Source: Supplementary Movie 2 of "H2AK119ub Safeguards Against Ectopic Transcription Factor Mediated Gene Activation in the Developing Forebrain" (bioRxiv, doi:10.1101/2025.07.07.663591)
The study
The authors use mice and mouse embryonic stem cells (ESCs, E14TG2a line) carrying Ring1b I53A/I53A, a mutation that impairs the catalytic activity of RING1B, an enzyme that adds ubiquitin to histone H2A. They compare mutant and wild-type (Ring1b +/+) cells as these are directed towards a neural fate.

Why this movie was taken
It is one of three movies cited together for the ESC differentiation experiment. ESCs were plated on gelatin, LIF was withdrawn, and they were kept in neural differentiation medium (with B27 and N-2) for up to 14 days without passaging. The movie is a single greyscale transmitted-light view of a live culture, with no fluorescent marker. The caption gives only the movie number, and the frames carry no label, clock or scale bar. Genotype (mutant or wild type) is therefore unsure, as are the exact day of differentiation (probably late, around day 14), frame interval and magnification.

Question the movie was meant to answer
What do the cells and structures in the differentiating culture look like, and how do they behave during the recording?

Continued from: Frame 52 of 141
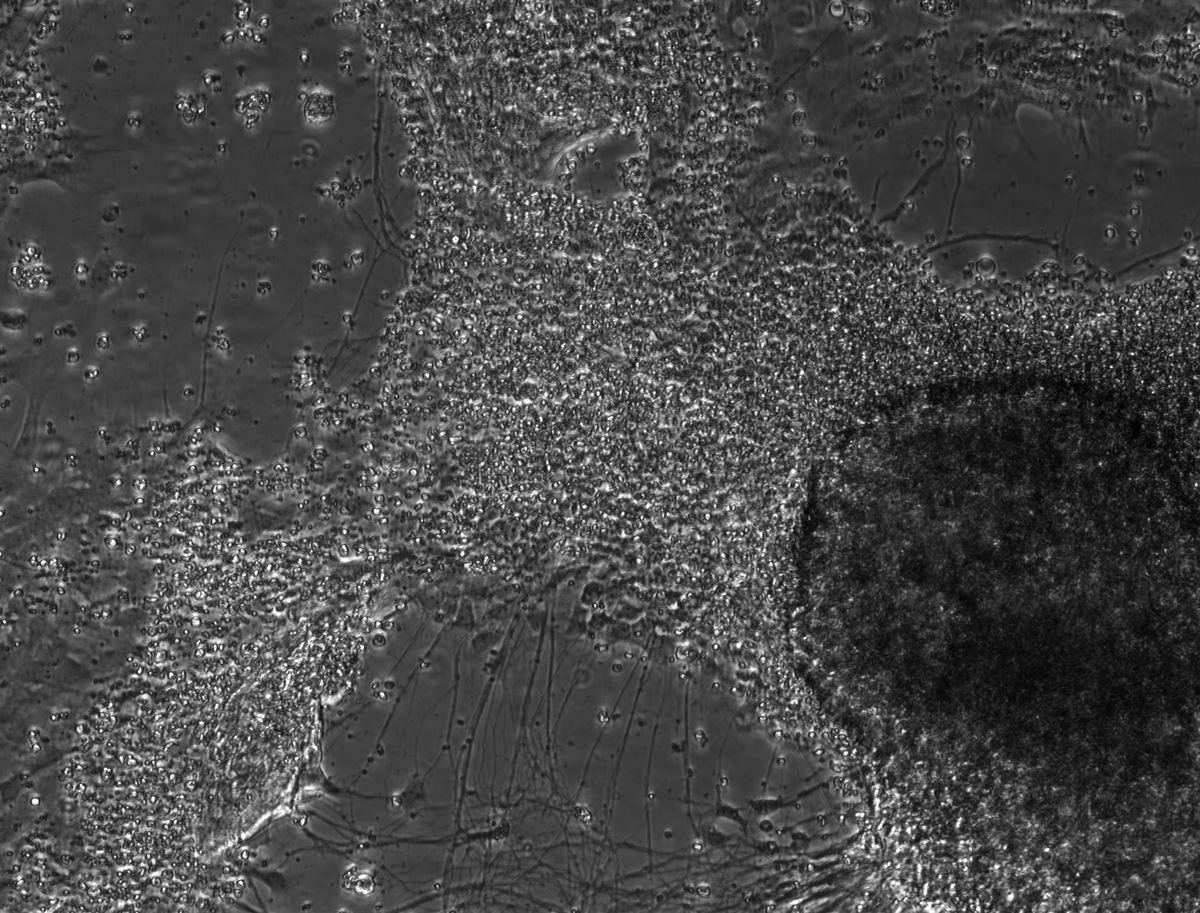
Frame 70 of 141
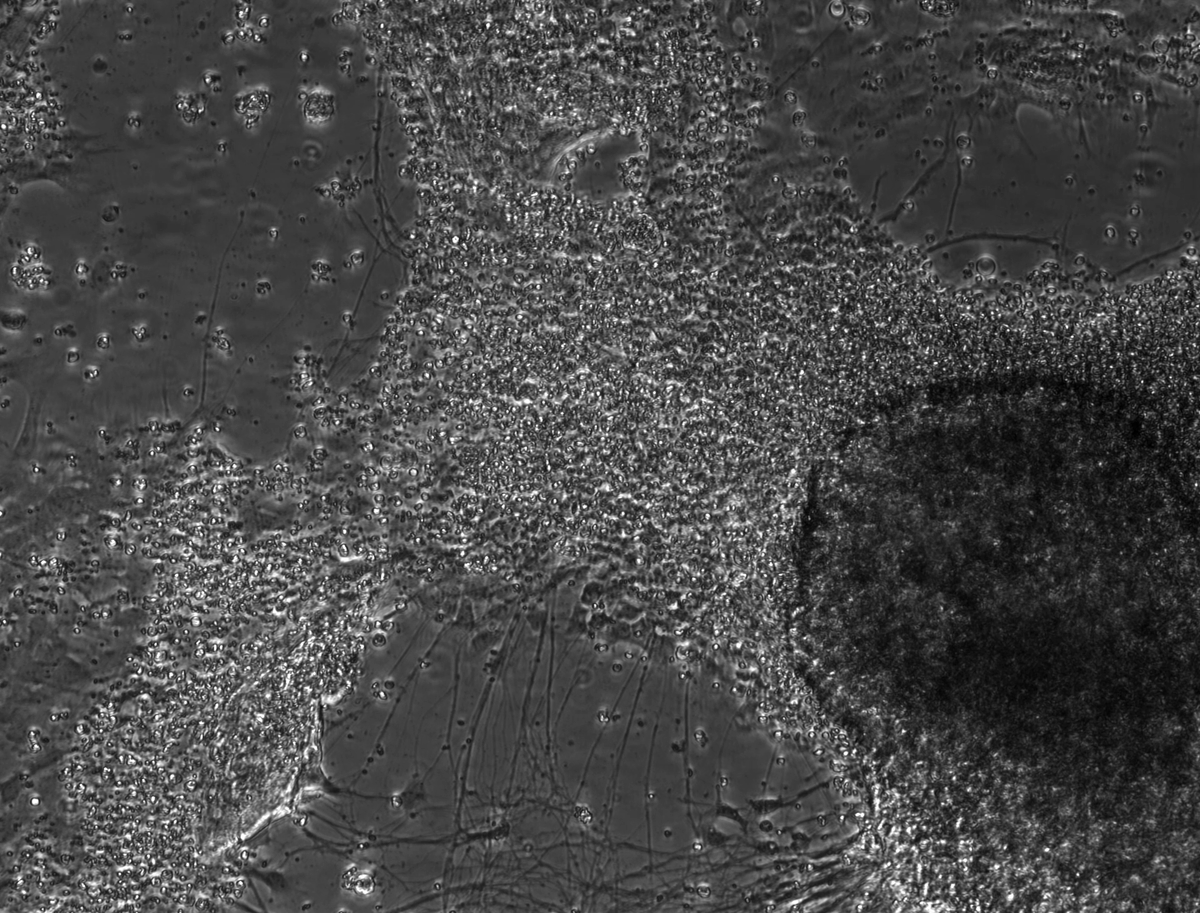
The contractile patches stay at rest, and no other part of the culture visibly takes over. Around the small opening the packed cells keep sharp outlines and the same spacing, without the directional streaking that marked the first twitch. The lower arm and its notch also hold position.

The silence after the paired twitch now spans nearly thirty frames, approaching the length of the quiet stretch before it. If the patches are rhythmic, their cycle is therefore slow relative to this recording; sporadic firing remains equally possible, and a very brief or weak twitch could have been missed. A muscle-like cell would have had ample time to relax if the frames are closely spaced, so the limit is probably how often a trigger arises rather than slow mechanical recovery. The unchanged resting shape also suggests that cell contacts and substrate adhesions are holding a steady balance of tension, with no delayed tearing or retraction.

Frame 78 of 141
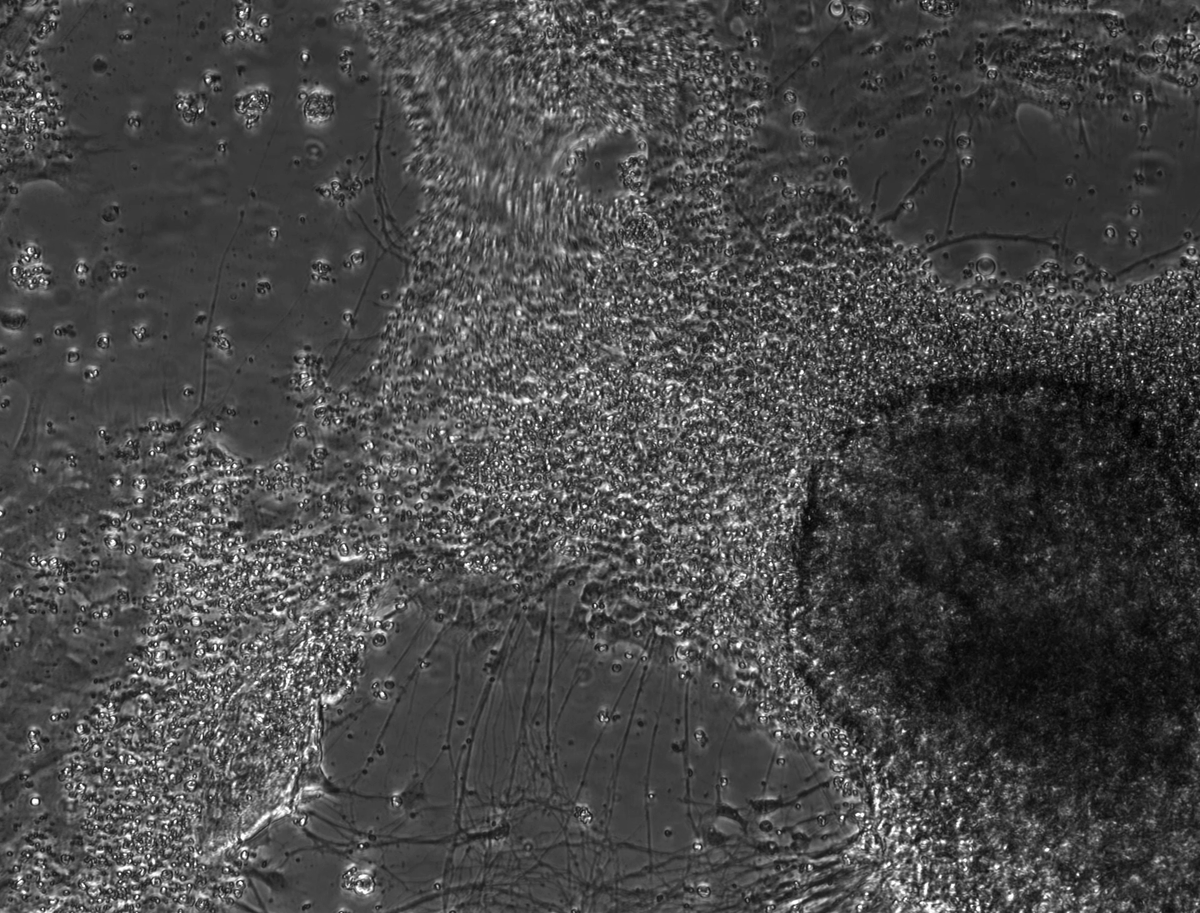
The first contractile patch fires again: cells between the free margin and the small opening stay sharp until the final frame, then smear abruptly into streaks along the arm. The same cells move along the same axis, and the opening's lip blurs again, so this is probably a repeat beat of one excitable group rather than a chance disturbance. The streaks shorten with distance into the central sheet, as expected if active cells drag passive neighbours through their junctions. The thick mass and the neurites stay still.

The onsets lie about 42 frames apart, and the quiet stretch before the first beat fits that spacing. A slow pacemaker, with membranes drifting back to threshold, is now more plausible, strengthening the cardiomyocyte-like guess, but one interval cannot prove rhythm. The lower arm is still sharp; last time it followed within a few frames, so its response now will test whether the two patches are coupled.

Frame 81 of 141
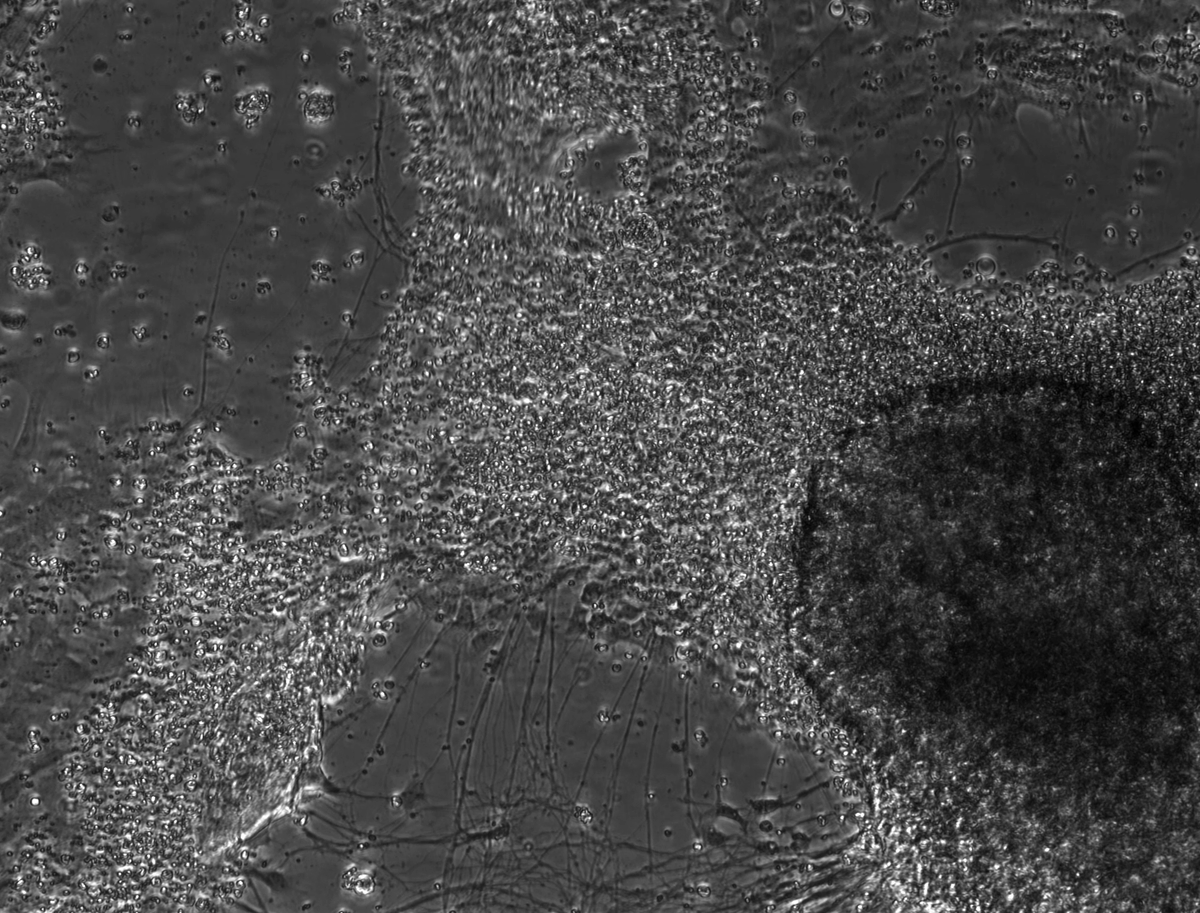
The first patch repeats its earlier twitch cycle and is now relaxing. Cells beside the opening sharpen almost at once after the fast pull, probably at peak shortening, then streak again along the arm over the next two frames, with shorter streaks in the last. The compact bright cell in the arm drifts back along the same axis, as expected for release rather than a second pull. The close match in site, direction and fast-then-slower course suggests a stereotyped, all-or-none calcium transient driving the same muscle-like cells.

In the final frame, cells at the upper end of the lower arm, near the gap, begin to look slightly smeared, while the tissue between the patches stays sharp. The lower arm began moving at about this delay last time, so if this grows, a conducted signal becomes likelier than coincidence, although the smear is still too faint to call a twitch. The presumed neurites and thick mass remain still.

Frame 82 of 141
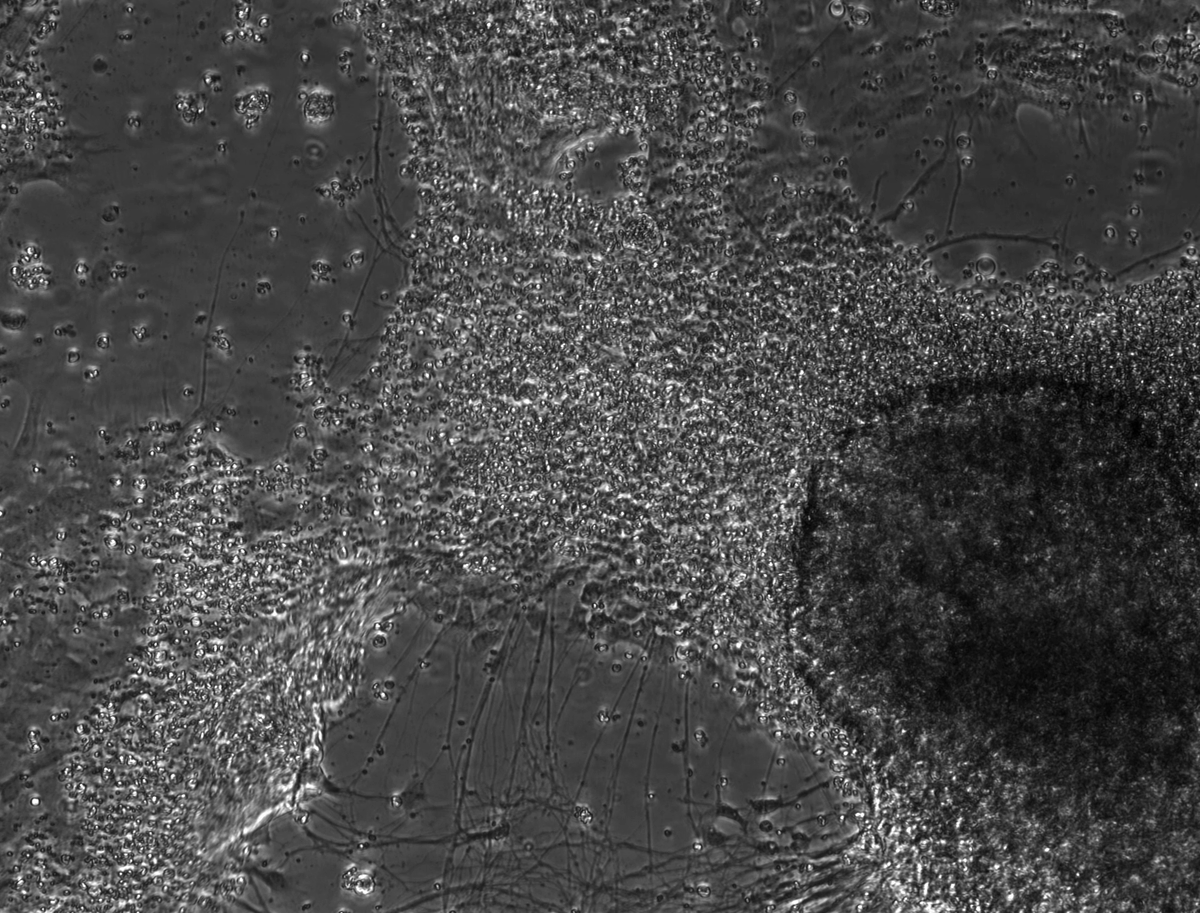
The lower arm twitches again, about four frames after the first patch, just as it did in the first paired event. The faint smear noted in the last frame has become strong streaking along the arm, longest in the upper cells beside the gap, and the marginal notch again shifts down the arm. The deeper cells move the other way, up the arm, so both ends are drawn towards a shortening zone near the notch. Meanwhile, cells beside the small opening have largely sharpened as the first patch finishes relaxing.

The repeated order and delay make chance much less likely and favour coupling, probably a signal conducted slowly through excitable or gap-junction-linked cells. The tissue between stays sharp and is only drawn slightly down towards the lower arm, so any signal crosses without visible shortening there, and direct pulling is a poor explanation. Two independent pacemakers with similar periods remain possible, since only two pairs have been seen. The neurites barely respond.

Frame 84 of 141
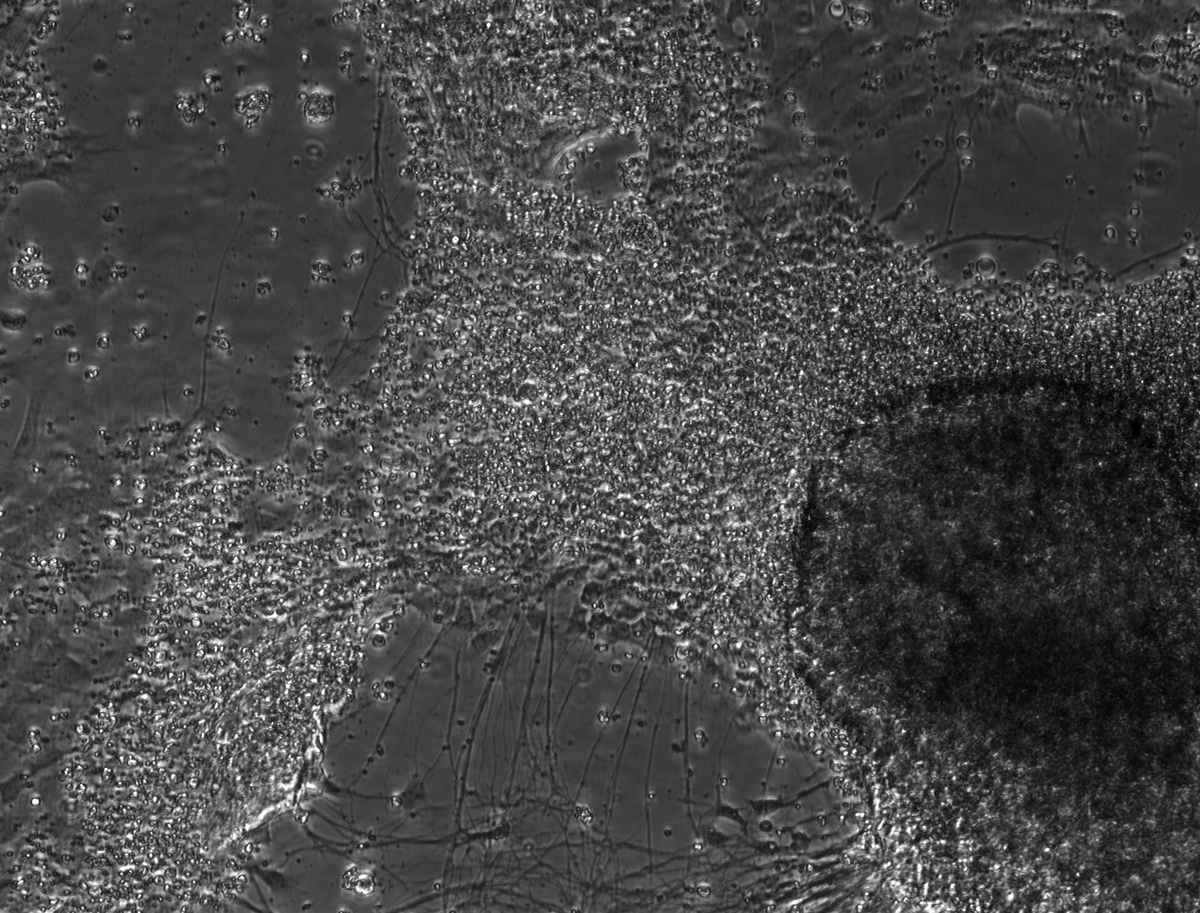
The lower arm reaches the peak of its second twitch and briefly holds it. Its cells, strongly streaked at the start, show only slight smearing in the next frame and are mostly sharp in the last. They are not yet back at rest: the upper cells and the marginal notch now sit about one cell diameter down the arm, their furthest position, and barely move between the last two frames. Deeper cells remain drawn up towards them. The sharpness therefore marks the turning point between pull and release, when calcium and crossbridge force in muscle-like cells would be near their height and balanced by stretched neighbours.

The same course followed the first pair, so the paired event repeats in order and in shape. Beside the small opening the cells and lip are sharp again, so the first patch has nearly relaxed and does not re-fire in response to the lower arm. That is compatible with one-way conduction or refractoriness, but does not establish either. The presumed neurites remain unbent.

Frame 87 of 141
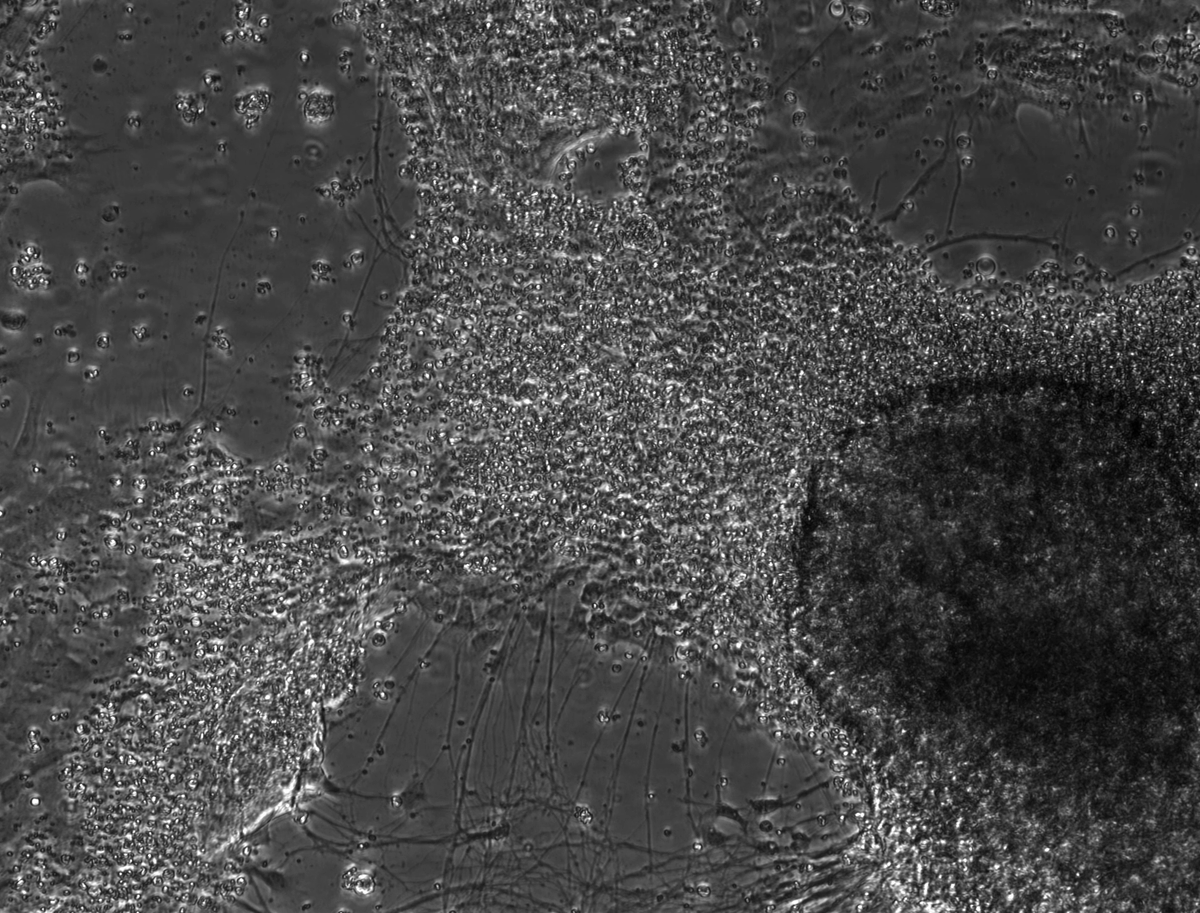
The lower arm is now relaxing from its second twitch. Its cells, nearly sharp at the peak, smear along the arm again, most obviously near the free margin, as they lengthen. The marginal notch moves back up the arm, opposite to its movement during the pull, and by the last frame it and the upper cells have regained more than half the distance. Deeper cells slide back down, so the two ends separate again.

A short hold followed by release over several frames fits muscle-like cells in which calcium, and so crossbridge force, stays high for a time before clearance lets stretched neighbours recoil. A second contraction is unlikely, because every part of the arm is moving towards its resting position. The streaking in the final frame means the return is unfinished. The first patch shows no re-firing, and the presumed neurites stay straight, so little of the recoil reaches them.

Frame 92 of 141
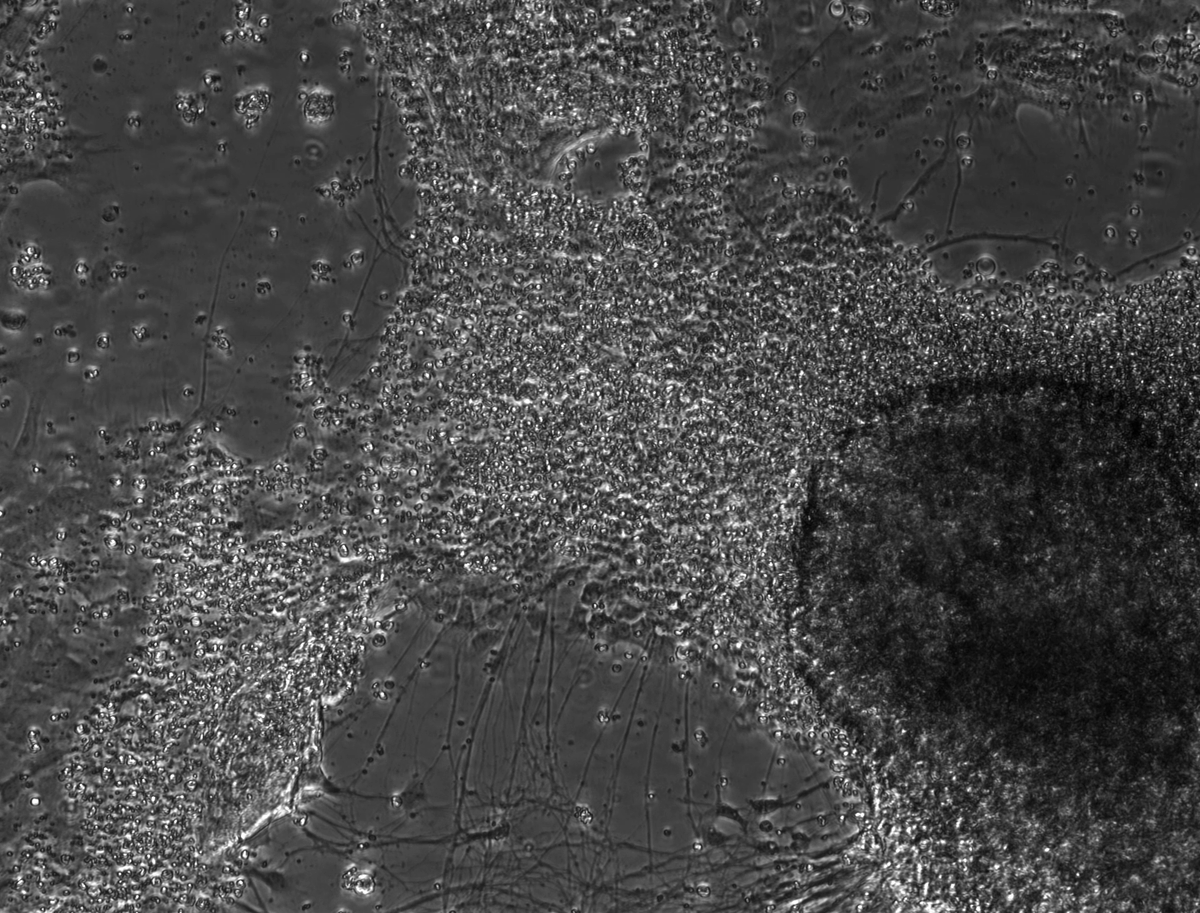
The lower arm brings its second relaxation almost to completion, and the culture approaches mechanical rest. The streaking beside the gap largely clears after the first frame because the recoil is slowing, not because it has stopped. The upper cells still glide up the arm, from about a third to about a tenth of their peak displacement, and the marginal notch follows them to within a trace of its resting place. The shortening was therefore reversible and leaves no lasting retraction. If these are muscle-like cells, calcium is probably now low and crossbridges mostly detached, with stretched neighbours and adhesions restoring length.

A faint grain along the arm persists, probably the alignment of the cells themselves. The cells beside the small opening stay sharp throughout, so neither patch re-triggers the other. This fits a refractory or simply untriggered state, but cannot separate coupling from two similarly timed pacemakers. If the roughly 42-frame spacing reflects a real rhythm, the first patch should fire again near frame 120. The presumed neurites keep their course and attachments.

